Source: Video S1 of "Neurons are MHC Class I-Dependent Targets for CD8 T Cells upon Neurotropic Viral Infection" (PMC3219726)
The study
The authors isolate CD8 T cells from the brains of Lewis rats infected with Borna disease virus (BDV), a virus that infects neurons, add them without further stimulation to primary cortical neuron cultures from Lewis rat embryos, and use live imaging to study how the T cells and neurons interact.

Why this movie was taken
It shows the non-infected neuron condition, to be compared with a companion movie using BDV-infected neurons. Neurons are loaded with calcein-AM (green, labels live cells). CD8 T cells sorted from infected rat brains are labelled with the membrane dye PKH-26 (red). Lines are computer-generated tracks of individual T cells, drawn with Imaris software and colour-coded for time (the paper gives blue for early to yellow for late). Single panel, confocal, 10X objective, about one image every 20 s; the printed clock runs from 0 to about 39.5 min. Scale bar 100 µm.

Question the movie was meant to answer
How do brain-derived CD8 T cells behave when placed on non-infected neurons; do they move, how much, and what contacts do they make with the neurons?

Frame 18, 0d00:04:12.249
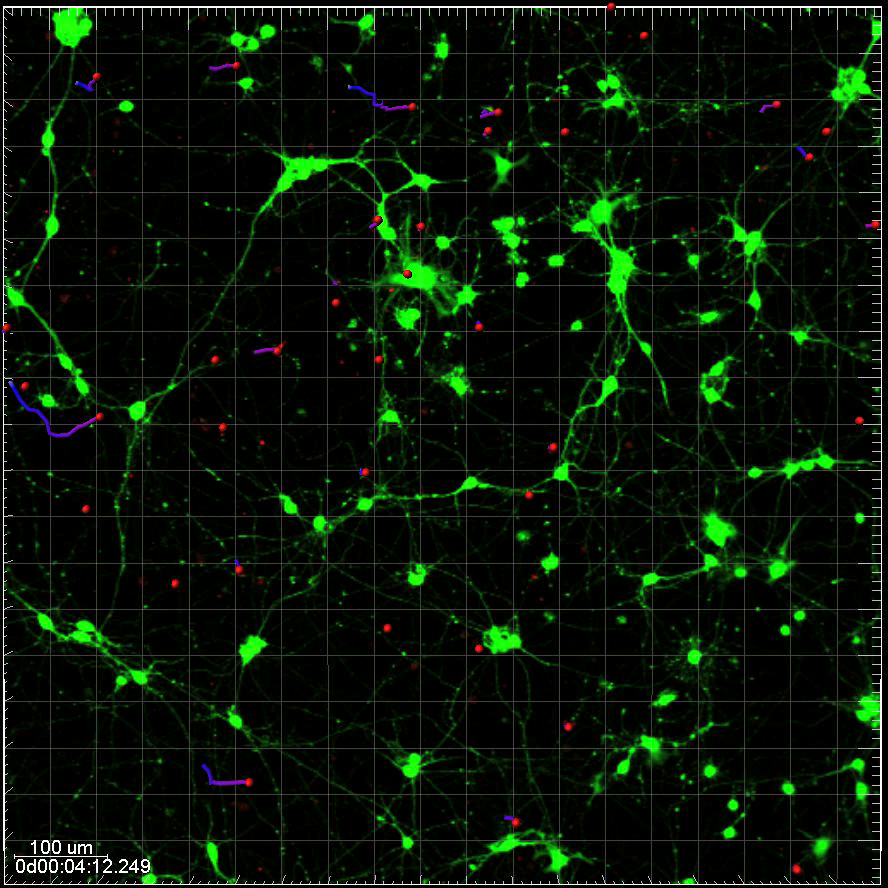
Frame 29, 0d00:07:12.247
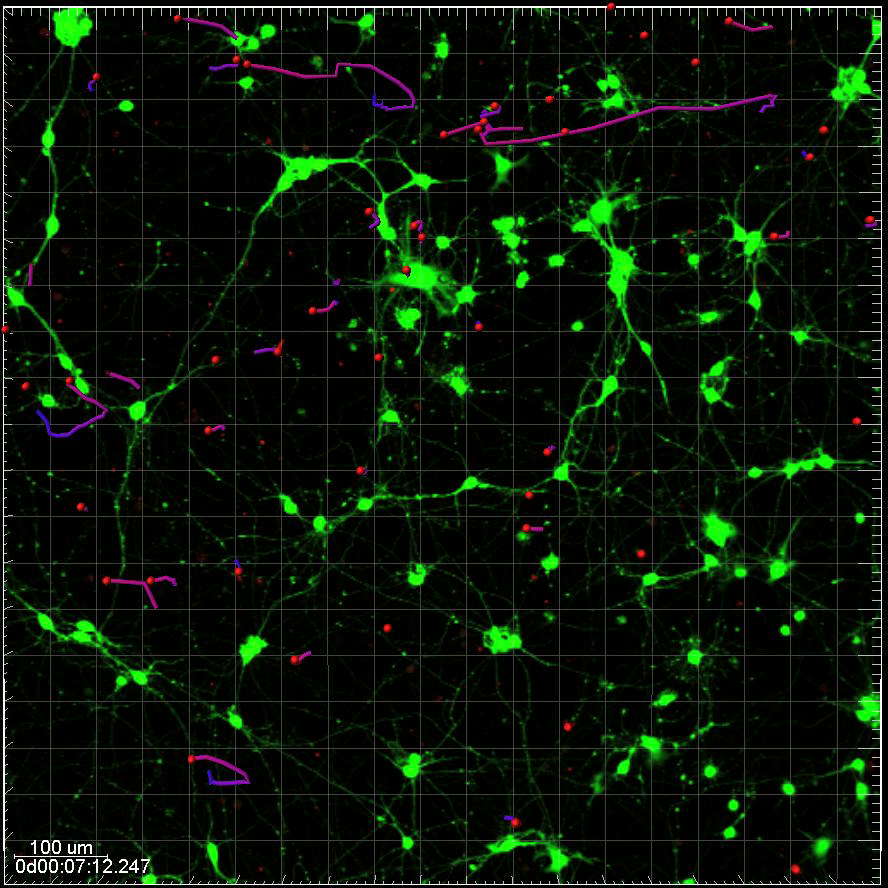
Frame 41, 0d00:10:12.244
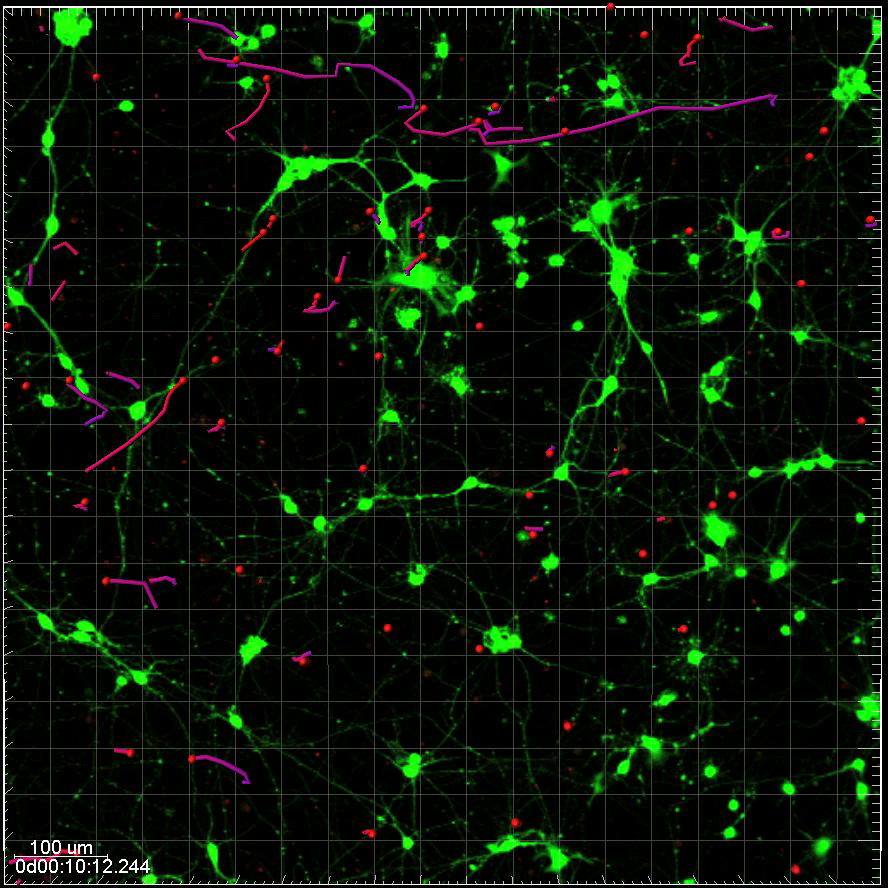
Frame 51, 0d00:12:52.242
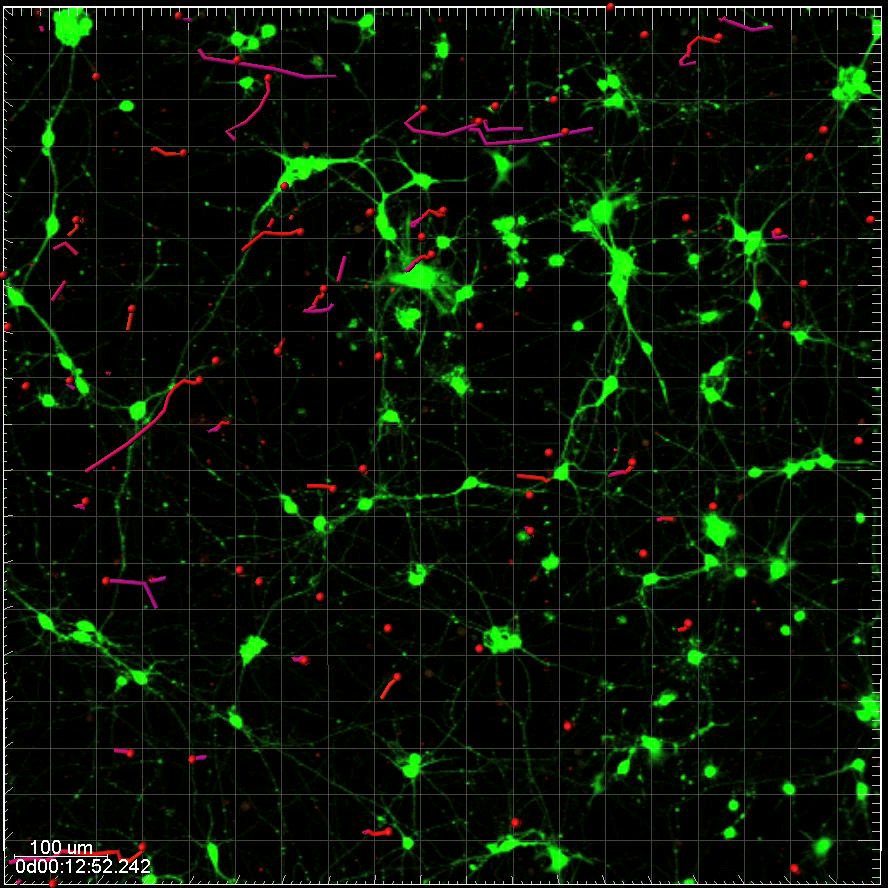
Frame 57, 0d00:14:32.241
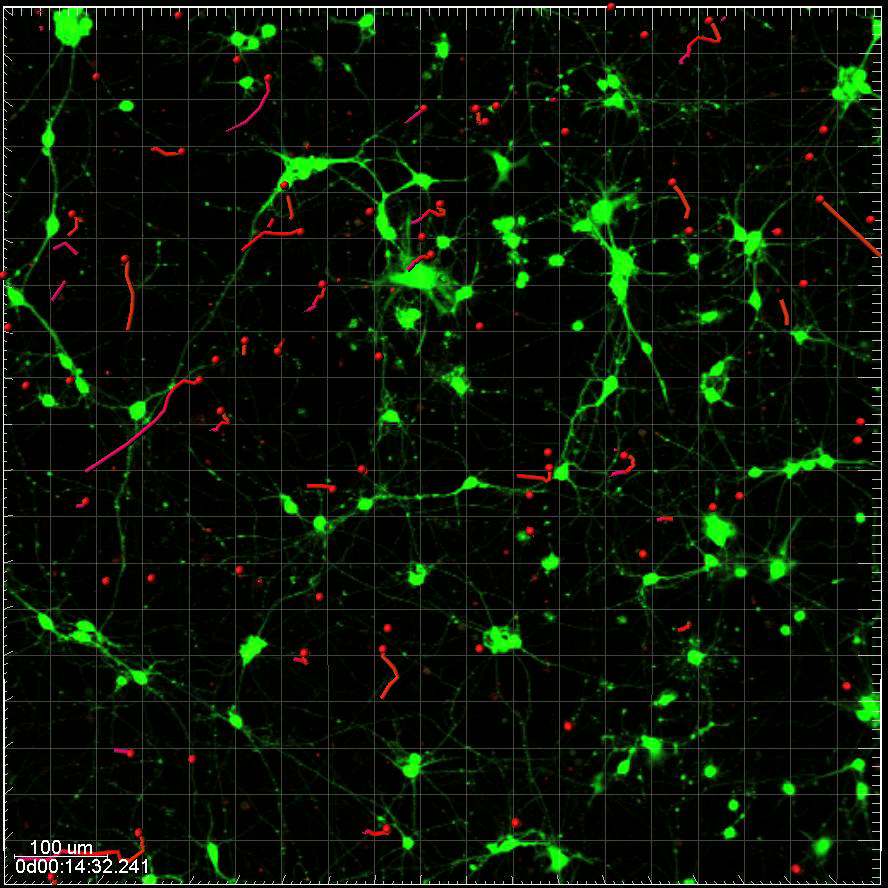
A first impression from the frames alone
T-cell tracks follow a shared, repeatedly turning drift, so much of the apparent motility is probably passive. Seen in frames: separated T cells move along near-parallel tracks and change heading in the same epochs: left near frame 29, right by frames 41-51, left and upward in frames 60-88, then mainly upward, with a rightward turn near frame 100. According to the notes, faint floating bodies turn the same way. Many steps are tens of µm per 20 s. Thin neurites do not visibly sway. Inference: medium movement acting on weakly attached cells explains most long tracks. This matters because the movie is a motility control, and its track lengths cannot be read directly as search behaviour.

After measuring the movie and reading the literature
Roaming T cells were probably drifting
In one movie said to show T cells actively roaming over healthy neurons, 156 of 159 large steps went the same general way as distant cells at that moment and blurry unmarked specks turned with them, so most of the long tracks probably show cells being carried by the fluid before they land.

Video S1 is presented as brain-derived CD8 T cells moving actively over non-infected neurons. I asked whether the long tracks record crawling or transport by the medium. The decisive tests, inert beads, fixed cells and depth, cannot be run on these files, so the cause stays inferred.

What is seen is strong in this one movie. Most marked cells are still: 93% of 20-s steps are under 2.5 px. Those that move, move together. For steps above 6 px, distant cells have a heading cosine of 0.80 against 0.24 when times are shuffled, and they turn jointly, left, right, left and up, up-right, then up. About 156 of 159 steps above 10 px go in the same half-plane as distant movers. The neurons do not shift.

Faint bodies that Imaris did not mark, taken away from every tracked cell, have the same heading in 15 of 15 epochs, mean cosine 0.978 against 0.285. Green-channel transients agree in 12 of 15. These bodies may include floating T cells, and they move only 4-9 px per step, slower than the fastest tracked cells, so direction is matched but not speed. Alignment falls to 0.40 at 5-8 µm/min, which leaves room for some crawling.

Of 44 fast tracks, 29 begin fast, 31 end at rest and two start from rest. Later, 85-89% of cells stay in place for ten minutes. I infer that cells settle through moving medium, land and stay, more than loosely attached cells sliding.

Repeats are mixed. S2 shows shared headings above 4 px (0.66 against 0.36), but not for its few steps above 6 px, and its faint bodies are too few. S3 has nearly one heading, so it is weak support. S1 does have more moving steps than S2, as the paper says, while landed cells are not stiller on infected neurons.

The paper reports 15.27 against 2.83 µm/min, with individual means to about 200 µm/min in Fig. 3C, and the passages read mention no drift correction or inert control. Its antigen and MHC I dependence could be real as capture or adhesion; I did not test that. Drift checks for immune-cell tracks are already published, so this is a known kind of artefact, here in a dataset where I found no earlier report. Beads, fixed labelled cells or the raw stacks would settle it.

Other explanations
1. Active crawling along a shared, changing cue: about 4%. Against: unmarked and partly yellowish bodies turn the same way; many steps exceed usual T-cell crawling speed (about 25-40 µm/min, established knowledge). For: the bodies could themselves be T cells.
2. Stage or sample drift: <1%; network fixed and about 90% of cells still.
3. False links: about 2%; links require the drawn line and the faint bodies are independent of the links, but a few very long steps could be mislinks.
4. Weakly attached cells sliding, or flow plus substantial active motility: about 4% that active motion supplies most of the long-track displacement. Only 2 of 44 fast tracks begin from rest, so landing is more common than detachment.
5. Landed cells are dead or dying: not testable here; would explain stillness, not the shared drift.

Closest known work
Nearest opened: PMC10079262 celltrackR (keyword passages): angle analysis and drift correction as quality control for immune-cell tracks. Same class of problem. What is left: only its application to this dataset, namely field-wide turning of T cells with unmarked bodies.
PMC3219726 (source, opened by keyword): same movies, read as active mobility.
PMC8100528 (opened by keyword): human CD8 T cells on astrocytes and neurons, with round, scanning, dancing and poking behaviours; no passive-transport account in the passages returned.
Abstract only: PMC4334969 (drift artefacts bias CD8 T-cell tracks in lymph node), PMC9960285 (CD8 T cells with cortical neurons), PMC11999694 (intended flow across endothelium).
Five searches found no critique of this paper's tracks; that is a limited search.

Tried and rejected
Several sphere detectors picked up track lines and were discarded. Whole-field cross-correlation was dominated by static signal and replaced by displacement histograms of transient bodies, which exclude near-stationary bodies by design. In S2 that test has too few bodies: no agreement (mean cosine -0.12, p 0.38), an uninformative failure. S2 steps >6 px: not above shuffled. My S1 mean for tracks >=2 min (4.8 µm/min; S2 2.6) is far from the paper's 15.27 and cannot be compared: different linking, one field. S1 still has the higher mean and more steps >4 px (5.2% vs 2.8%), in line with the paper's direction. Stage drift rejected.

